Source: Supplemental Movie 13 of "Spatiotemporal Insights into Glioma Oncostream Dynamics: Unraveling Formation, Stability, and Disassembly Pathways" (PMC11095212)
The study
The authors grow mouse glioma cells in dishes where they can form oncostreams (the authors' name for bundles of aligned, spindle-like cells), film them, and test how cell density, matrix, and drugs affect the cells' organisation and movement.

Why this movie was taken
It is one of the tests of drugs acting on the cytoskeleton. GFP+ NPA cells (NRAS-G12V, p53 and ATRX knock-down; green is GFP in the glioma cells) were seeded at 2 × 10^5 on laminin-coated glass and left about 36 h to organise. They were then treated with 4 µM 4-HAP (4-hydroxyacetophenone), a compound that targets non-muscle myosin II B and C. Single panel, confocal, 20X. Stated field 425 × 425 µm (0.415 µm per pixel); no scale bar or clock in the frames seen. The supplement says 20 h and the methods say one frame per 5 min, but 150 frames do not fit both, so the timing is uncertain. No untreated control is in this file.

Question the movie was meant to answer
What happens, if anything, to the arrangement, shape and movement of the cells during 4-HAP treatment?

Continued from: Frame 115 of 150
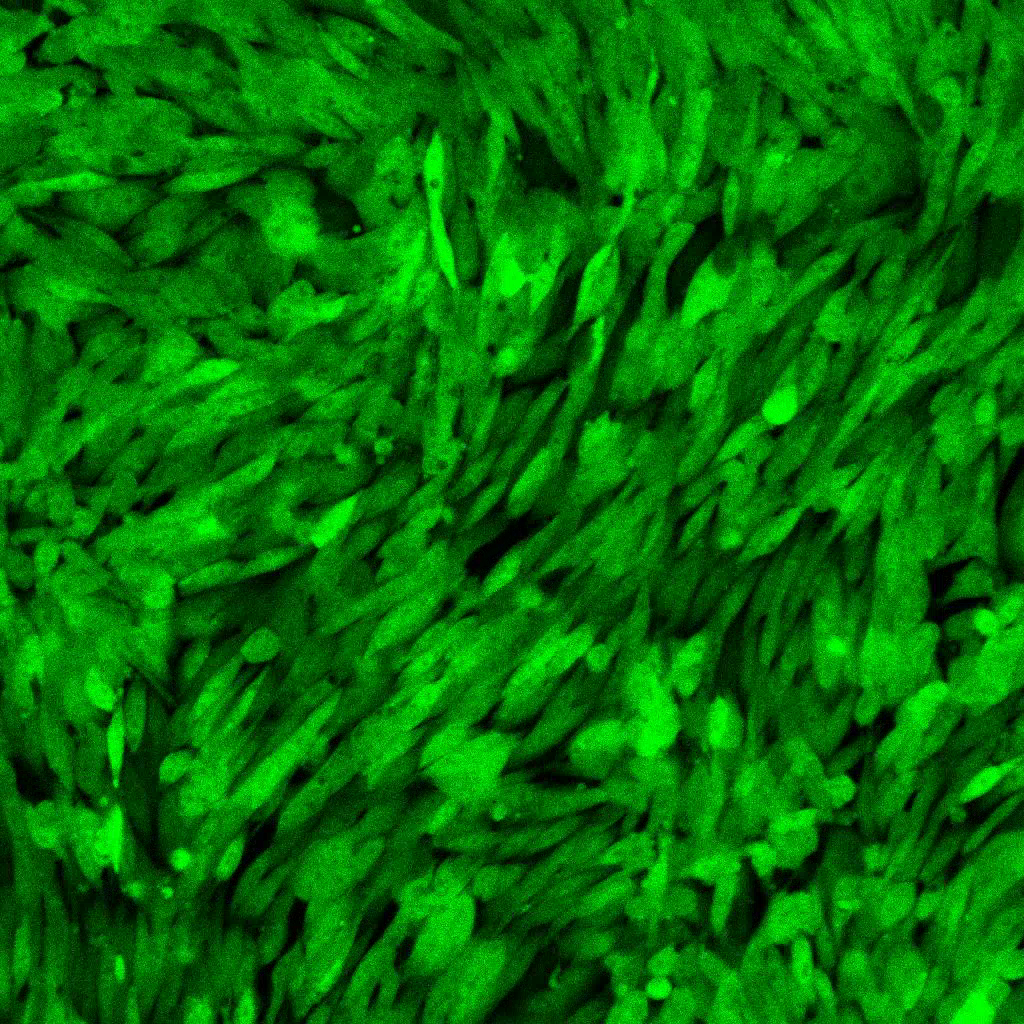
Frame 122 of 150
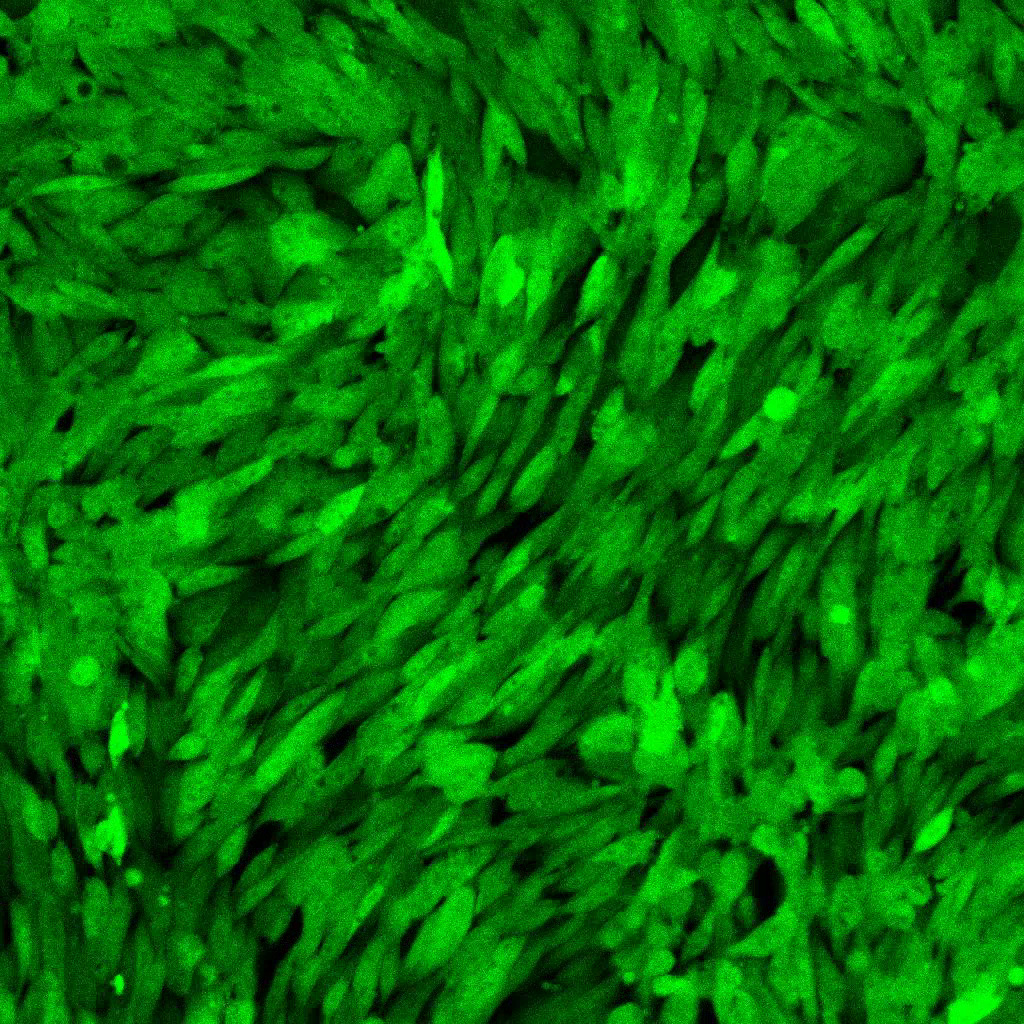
The oncostream keeps its axis while movement and death continue beside it. On the lower flank, a bright spindle advances roughly a cell length along its own long axis, mostly in the first half of the interval. It shortens into a plump body during the advance, then lengthens again and nearly stops. That fits a pulse of adhesion and rear retraction, so cells can still migrate in bursts under 4-HAP.

Nearby, a dark wedge widens into an oval gap as adjoining cells draw apart, probably under tension. At the very end a neighbouring smooth, broad cell becomes lobed, which may be the start of blebbing. Within the band, by contrast, the small gap narrows to a slit along the shared axis.

The cell that had shortened in the band quickly becomes a ball and stays round without a furrow, so mitosis and reversible rounding both remain possible; its tapered "process" now looks like a separate neighbour. Near the band's lower end, a bright column becomes ragged and beaded, from either death or partial retraction.

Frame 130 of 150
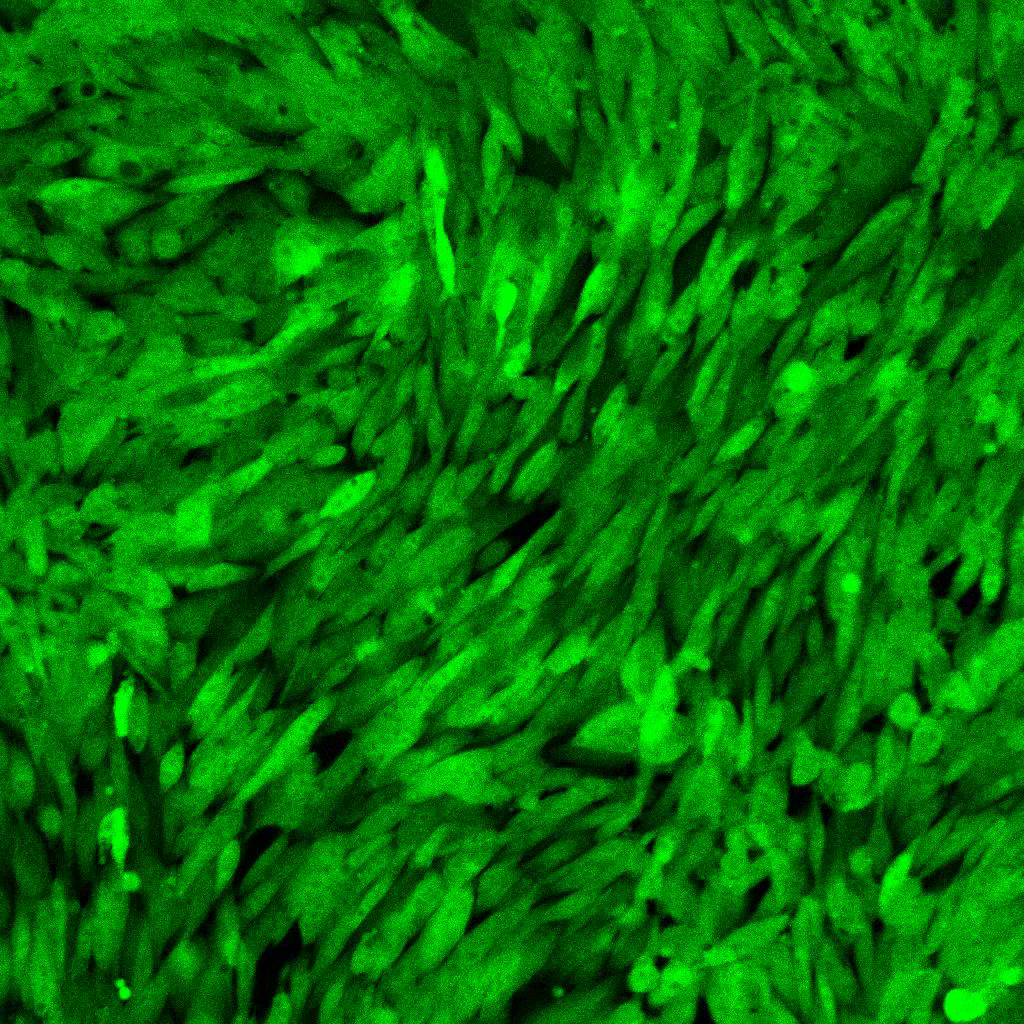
The oncostream keeps its axis while cells on its lower flank close one gap and fail to hold another. The oval gap narrows steadily to a slit by mid-interval and is then filled as neighbouring cells close in, whereas a dim cell spreads into the gap at the flank's far side, then pulls back, so the gap reopens. The bright spindle beside them shortens and advances again, so its near-stop was only a pause. A blunt cell nearer the band draws out a broad, lasting point as space opens beneath it.

At the band's upper edge, a broad bright cell shrinks quickly late on to a teardrop on a thin process, probably retracting while still anchored. Two compact round bodies also appear late on the lower flank; detachment, death or division could each produce them.

Within the band, the ball shifts slightly without dividing. Near the lower end, the beaded column becomes smoother, favouring partial retraction over death. Contractility and adhesion turnover therefore probably persist under 4-HAP.

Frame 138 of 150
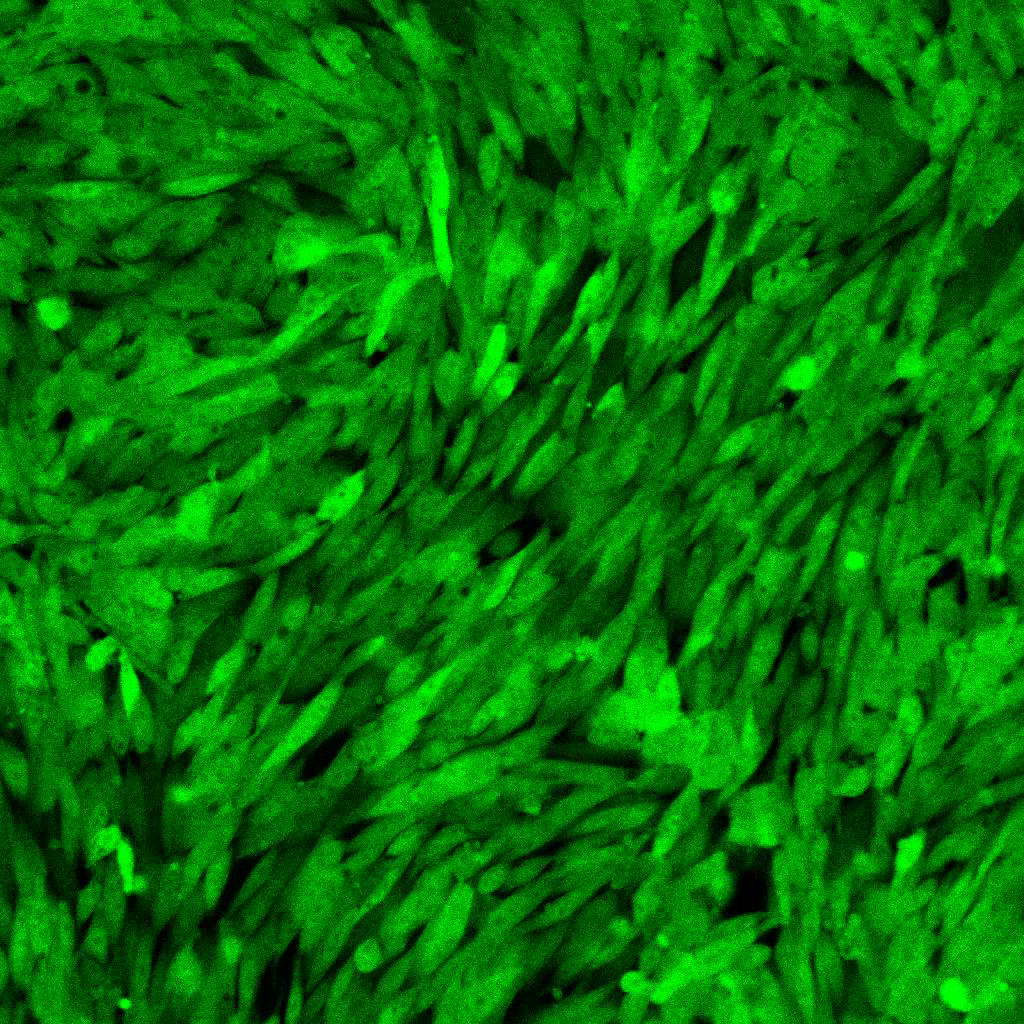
The oncostream keeps its axis while its lower flank tears in one place and knits in another. The narrow opening there enlarges at first, then closes by the time a new gap opens a little farther out. That gap grows over a few frames with thin strands briefly spanning it, probably retraction fibres or stretched processes, and ends as a clean hole beside a blocky, spread cell. This fits tension locally exceeding adhesion.

The two compact round bodies beside it lose their round outlines early, and an elongated cell lies there at the end, favouring respreading over death.

At the band's upper edge, the teardrop draws out into a short column roughly a cell length along its own thin process, so that process was probably a leading extension, not the retracting anchor I suggested. Where swirl meets band, a broad bright cell extends a long process.

Late on, round cells appear in the swirl and at the band's upper edge, from mitosis or detachment. The ball within the band becomes angular without visibly dividing, perhaps respreading. Protrusion and migration therefore continue under 4-HAP.

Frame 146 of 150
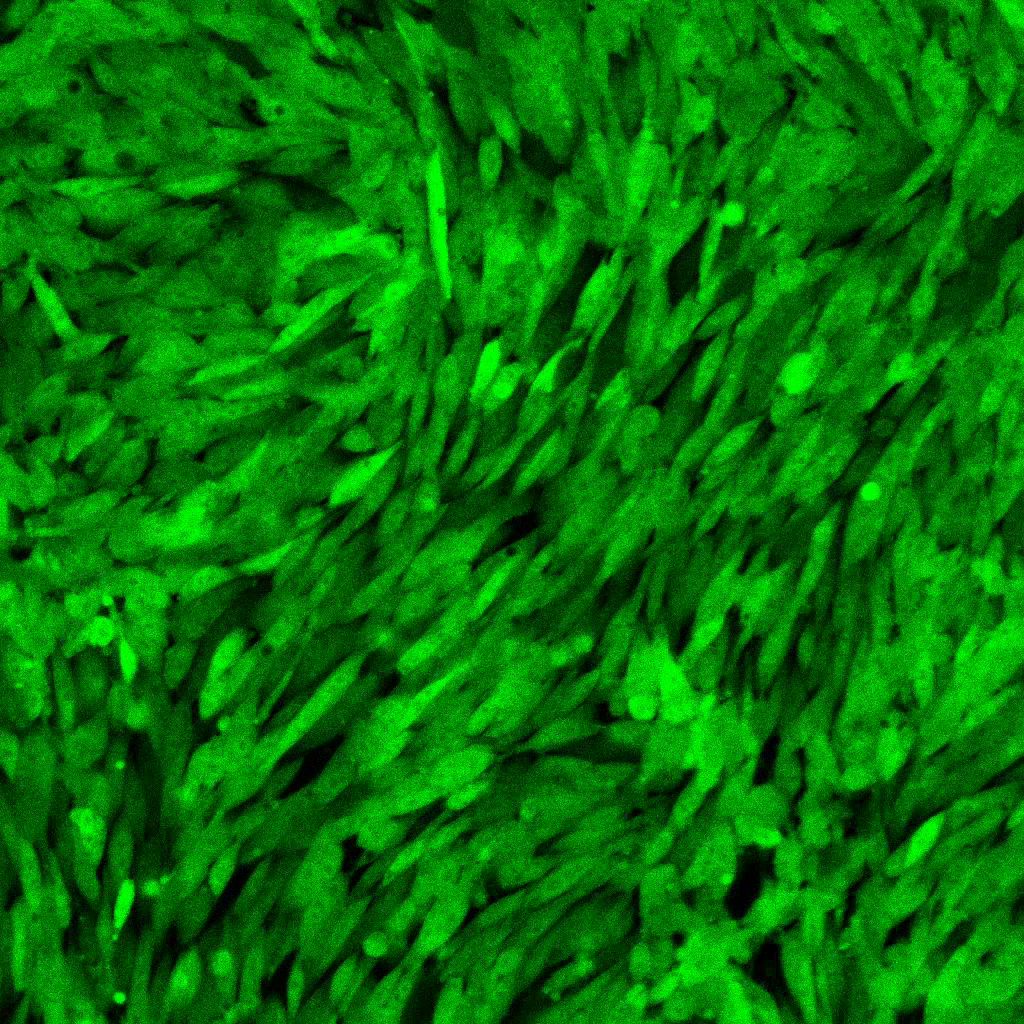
The oncostream still holds its axis, and cells beside it keep reversing their shapes. In the swirl, the newly round cell draws out into a spindle within a few frames without visibly dividing, which favours brief loss of adhesion over mitosis. Its counterpart at the band's upper edge stays round, so mitosis remains possible there.

On the lower flank, a blunt bright cell becomes a tapered spindle almost at once and keeps that form. The broad bright cluster nearby resolves into an angular cell with a smooth ball beside it; rounding, division or unmasking of an overlapping cell could each explain this. Neighbours close one dark opening by mid-interval, while another opens as a slit beside the cluster and the large hole only narrows, so repair remains uneven.

A small round body also travels steadily along the shared axis, about a cell length. It may be a weakly attached cell or a fragment carried by neighbours, so it is poor evidence of active migration.

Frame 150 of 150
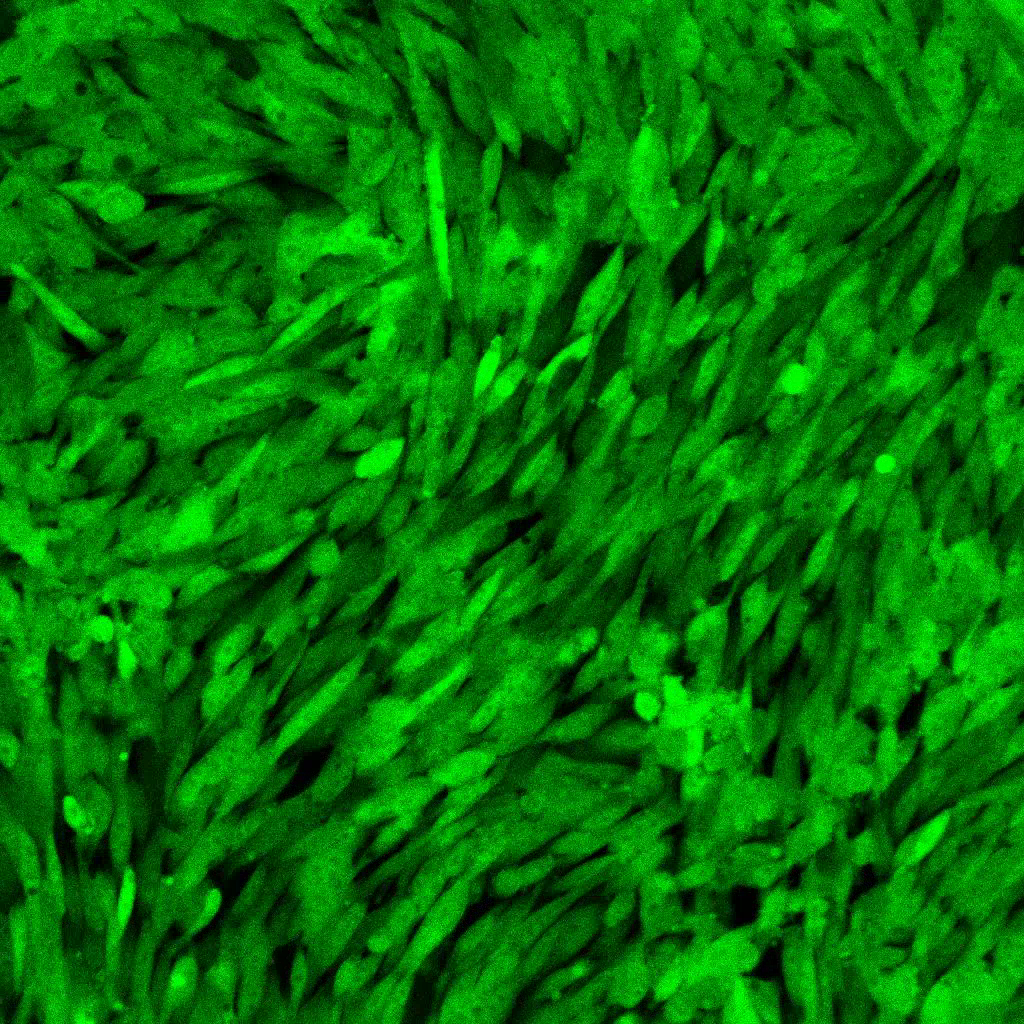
The oncostream ends with its axis intact, while cells on its lower flank pull apart and at least one probably starts to die. The angular bright cell there shortens from a cone into a crumpled body, and in the second half of the interval a gap opens where its tip had been. The broad cell beside it becomes lobed and granular almost at once, favouring blebbing death. The smooth ball stays separate without a furrow, so its origin remains unclear. Nearby, cells narrow the large hole and partly close the slit, but another opening appears farther out.

The respread spindle in the swirl lengthens further, while a spindle where swirl meets band contracts to an oval. The round cell at the band's upper edge becomes lobed early in the interval and has almost faded by its end, without visible daughters, so death or loss from the plane fits better than mitosis.

Over the whole movie, alignment survives 4-HAP exposure, with continuing shape change, bursts of movement, several divisions and local death. Contractility probably persists, but without a control, subtler effects on speed, division or survival cannot be judged.

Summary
Crowded spindle-shaped glioma cells keep a common axis, probably by steric contact while pulling on laminin through actomyosin. A diagonal oncostream is present at frame 1 and still there at frame 150, about 12 h later at 5 min per frame, or 20 h by the supplement. Its axis stays within a few degrees and its order does not fall (about 0.75 at the start, 0.8 at the end, where 1 is perfect alignment). Within it, cells shorten, round, respread and slide past one another, so order outlasts any one cell's shape. Cells move more along the band than across it, and the small net shift reverses over time, so there is no steady common flow. Individuals move in bursts: a slender cell by about 47 µm over frames 40–48 (about 3–4 or 5–6.5 h), a spindle in the band by 22 µm by frame 100, another on the lower flank by about 30 µm twice by frame 128.

Some cells complete division, after only a few frames as a ball: clear splits occur at frame 28 beyond the upper flank, frame 41 on the lower flank and frame 58 near the band's lower end, with a probable one near the swirl at frame 113. Others die by blebbing: by the swirl around frames 74–78, in the band around 82–86 and on the lower flank around 93–98. The swirl's broad, flat cells give way to more slender ones, and local order there rises from about 0.15 to 0.3 by frame 48 and 0.46 by the end. GFP shows cell outlines only, so contractility is inferred.

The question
The movie answers this partly. During 4-HAP treatment, the oncostream does not disassemble: its axis is recognisable in frames 1, 48, 87, 115 and 150, and whole-field alignment rises slightly. The cells do not all round up or stop; spindles persist, individuals switch shape (frames 48, 87 and 146), some migrate (frames 40–48, 100, 122 and 130) and some divide. Frame-to-frame motion shows no marked slowing from start to end. Disorder stays local, mainly gaps and irregular cells on the lower flank in frames 115 and 150.

The movie cannot show what 4-HAP caused. Without a matched untreated control or pre-treatment frames, an early slowing, stiffening or extra death could go unnoticed, and the uncertain interval prevents reliable speeds. An untreated crowded culture filmed for another test in this study (Movie 14) also stays aligned while cells round, turn ragged and open gaps, so these local events need no drug. Nothing here confirms that the drug engaged myosin IIB or IIC.

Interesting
1. The swirl becomes more aligned with the oncostream, with much of the change by frames 48–64. The aligned domain may recruit neighbours, or rising density may favour spindles. I am confident of the change, not its cause. Orientation maps of several treated and untreated fields, with nuclear counts, would separate these.

2. Rounded cells differ in fate. Some split within about three to five frames, others respread or shrink, and one ball in the band stays essentially round from about frame 114 to the end (about 3 or 5 h) without dividing. This could be mitotic arrest, loss of adhesion or slow death; IIA could drive the divisions that succeed. A live chromatin marker with phospho-histone H3 staining, with and without 4-HAP, would test it.

3. Death does not always leave a hole. Beside the cell that blebbed on the lower flank, a gap opened within two frames and lasted, whereas space beside the spindle that died in the band around frame 82 closed within about seven frames. Local tension or adhesion may decide which happens; that is a guess. Gaps were already common on the lower flank before frame 93. Single-cell laser ablation, a caspase reporter and traction imaging could establish the order, with low-light and vehicle controls to check light and drug toxicity.

